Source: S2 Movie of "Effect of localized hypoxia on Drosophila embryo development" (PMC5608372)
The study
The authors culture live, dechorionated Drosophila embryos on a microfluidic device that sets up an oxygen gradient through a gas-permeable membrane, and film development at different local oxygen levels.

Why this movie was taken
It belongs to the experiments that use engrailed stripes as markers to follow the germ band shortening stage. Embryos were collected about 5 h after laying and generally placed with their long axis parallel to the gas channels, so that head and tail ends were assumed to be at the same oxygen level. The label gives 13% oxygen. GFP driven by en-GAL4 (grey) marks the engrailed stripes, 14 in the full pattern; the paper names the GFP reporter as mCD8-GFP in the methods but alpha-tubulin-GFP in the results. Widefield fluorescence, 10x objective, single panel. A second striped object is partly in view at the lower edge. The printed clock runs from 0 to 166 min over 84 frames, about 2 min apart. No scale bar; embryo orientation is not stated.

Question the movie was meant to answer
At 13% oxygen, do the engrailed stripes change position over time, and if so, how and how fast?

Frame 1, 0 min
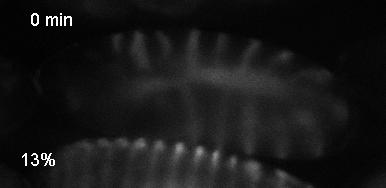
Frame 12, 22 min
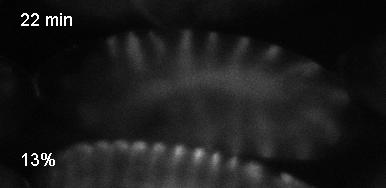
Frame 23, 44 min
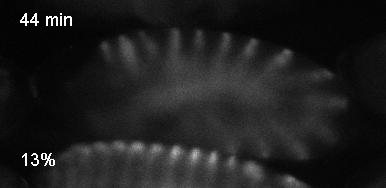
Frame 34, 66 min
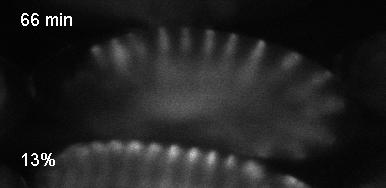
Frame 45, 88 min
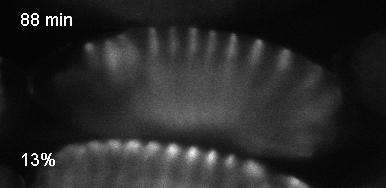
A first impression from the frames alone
The neighbour's segments appear to spread apart while the main embryo's compact. Seen: the notes use the neighbour as a drift reference, but its stripes do not move as a rigid set. Following the same five adjacent bright stripe ends in the close-ups, their span grows by roughly 10-15% over the movie, including about 7% after the focus change (frames 50 to 84). The headward members first shift toward the main embryo's head end and then partly return, while the tailward members end up displaced tailward. Inference: the 'small tailward drift' in notes 6-8 may partly be this expansion, so subtracting it could bias the small late shifts reported for the gnathal and tail stripes. If real, an embryo that is probably at another stage is lengthening its segments along the long axis at the same nominal oxygen level. Rolling that brings a differently curved side to the edge, or a changing focal plane, could also do this. The focus jump adds some of the change, but the trend appears on both sides of it.

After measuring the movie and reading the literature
Neighbour embryo's stripe ends slowly spread apart
In the one fly embryo lying beside the filmed one, the visible ends of the body stripes spread apart by about a sixth in under three hours, but the main embryo's stripes also spread after its tail has retracted, so this is probably ordinary later development and mainly a warning against using the neighbour as a fixed ruler.

What could not be tested comes first. One neighbour embryo is partly in view, at one nominal oxygen level, without depth information. Its stage, orientation and the cause of its movement are inferences, and no oxygen effect can be claimed: the only other movie has no striped neighbour.

What is seen is solid. The span of five stripe ends grows 3.5% before the focus change, steps by about 3% at it, and grows 9.9% afterwards with 0.24 px scatter. It is not even. After frame 49, five of seven gaps grow by 6 to 21% and two by under 2%; before it, four of seven grow and three are flat. Only two of seven gaps clearly grow on both sides of the focus change.

After frame 49 the vitelline reflection on the main embryo hardly moves sideways (-0.6 px). The neighbour's ends move right by increasing amounts, from about 0 to 14 px. Before it, part of the leftward shift is image drift, but two marks disagree on how much: 7 px against 3 to 4 px. I cannot say which end moved in that period.

The spread is not simply whole segments lengthening. Below the moving edge it is 5 to 10% down to about 20 px and 2 to 3% from 26 px. A modest rigid roll fits poorly, because the late spans of 92 to 93 px exist at no visible depth at frame 49, and the early edge span is found at no depth at the end. A large roll from the hidden side remains possible.

The contrast with the main embryo also softens. It compacts during retraction, then its five-stripe span rises from 73.7 to 80.1 px between frames 60 and 82, with six of seven gaps growing and one shrinking. The neighbour, apparently retracted from the start, may simply be further along.

Its head is probably to the right, judging by the broad spot, gap and isolated spot there. Motion would then be headward, in line with the known forward movement of en-marked segments during dorsal closure and head involution (PMC5359570). I put ordinary development at 65% and rolling at 15%.

The source paper measures stripe passage only and does not mention the neighbour, though Fig 1E and F appear to show it. The practical lesson stands: after frame 49 the neighbour would suggest 0 to 14 px of drift depending on the stripe chosen, so it is not a safe reference. The reader was right on that point. Real, but ordinary.

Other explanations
1. Rolling: about 15%. For: fanned stripes; the edge itself moves about 4 px up after frame 49, but the vitelline mark moves up 5 px too. Against: the roll test above. A large roll bringing entirely hidden, wider-spaced tissue into view, or a roll with deformation, is not excluded.
2. Focus or magnification: explains the 2.3 px step; about 5% for the rest. A magnification change would stretch gaps and depths equally; after frame 49 gaps grow 0.9 to 21.4% and depths 2 to 10%.
3. Stage drift: explains part of the early leftward shift (3 to 7 px depending on the mark), cannot change spacing. Under 2%.
4. Saturation moving spot centroids: small; ridges below the tips spread by 7 to 10% as well. About 3%.
5. A specific effect of 13% oxygen: untested, no control. About 3%.
Remainder: other or mixed causes.

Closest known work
Nearest opened: PMC5359570 (passages). Light-sheet en-reporter imaging of stages 13-16; 'the dorsal ridge and the epidermal segments' move anteriorly and over the head during dorsal closure and head involution. Same: en-marked segments shifting along the body axis after retraction. Differs: its subject is the eye-antenna primordium, and no stripe spacing is given in the passages read. What is left as new: only a number for spacing in one partly visible embryo.
PMC9148979 (opened, keyword passages): dorso-ventral cell length in dorsal closure; no axial spacing in those passages.
PMC3310051 (opened, keyword passages): retraction and en pattern under force; no spacing time course in those passages.
PMC3208594 (not opened, abstract opening only): tissue deformation in dorsal closure.

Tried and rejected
- First registration script failed on a library argument; rerun as a check.
- Lower-left block as drift mark: rejected, influenced by the burnt-in '13%' label. The label-free arc gave a smaller shift than the vitelline mark, so I withdrew my earlier statement that nothing reverses after drift correction.
- My earlier figure of 'gaps grow 7 to 23%' was wrong and is replaced by 0.9 to 21.4%.
- My earlier 'edge-restricted' claim is widened to an outer band of about 20 px.
- Main outline and right vitelline registration: low correlation, unused.
- Upper neighbour shifts -4 px after frame 49: this disagrees with the vitelline mark; diffuse outline of a living embryo, so not used, but it would make the rightward motion larger, not smaller.
- Main embryo at 30-38 px depth: tracker jumped stripe, unused.
- Uniform stretch plus translation leaves 0.4 to 0.9 px residuals, so it is only a summary.
- Literature searches found no axial stripe-spacing measurement after retraction.

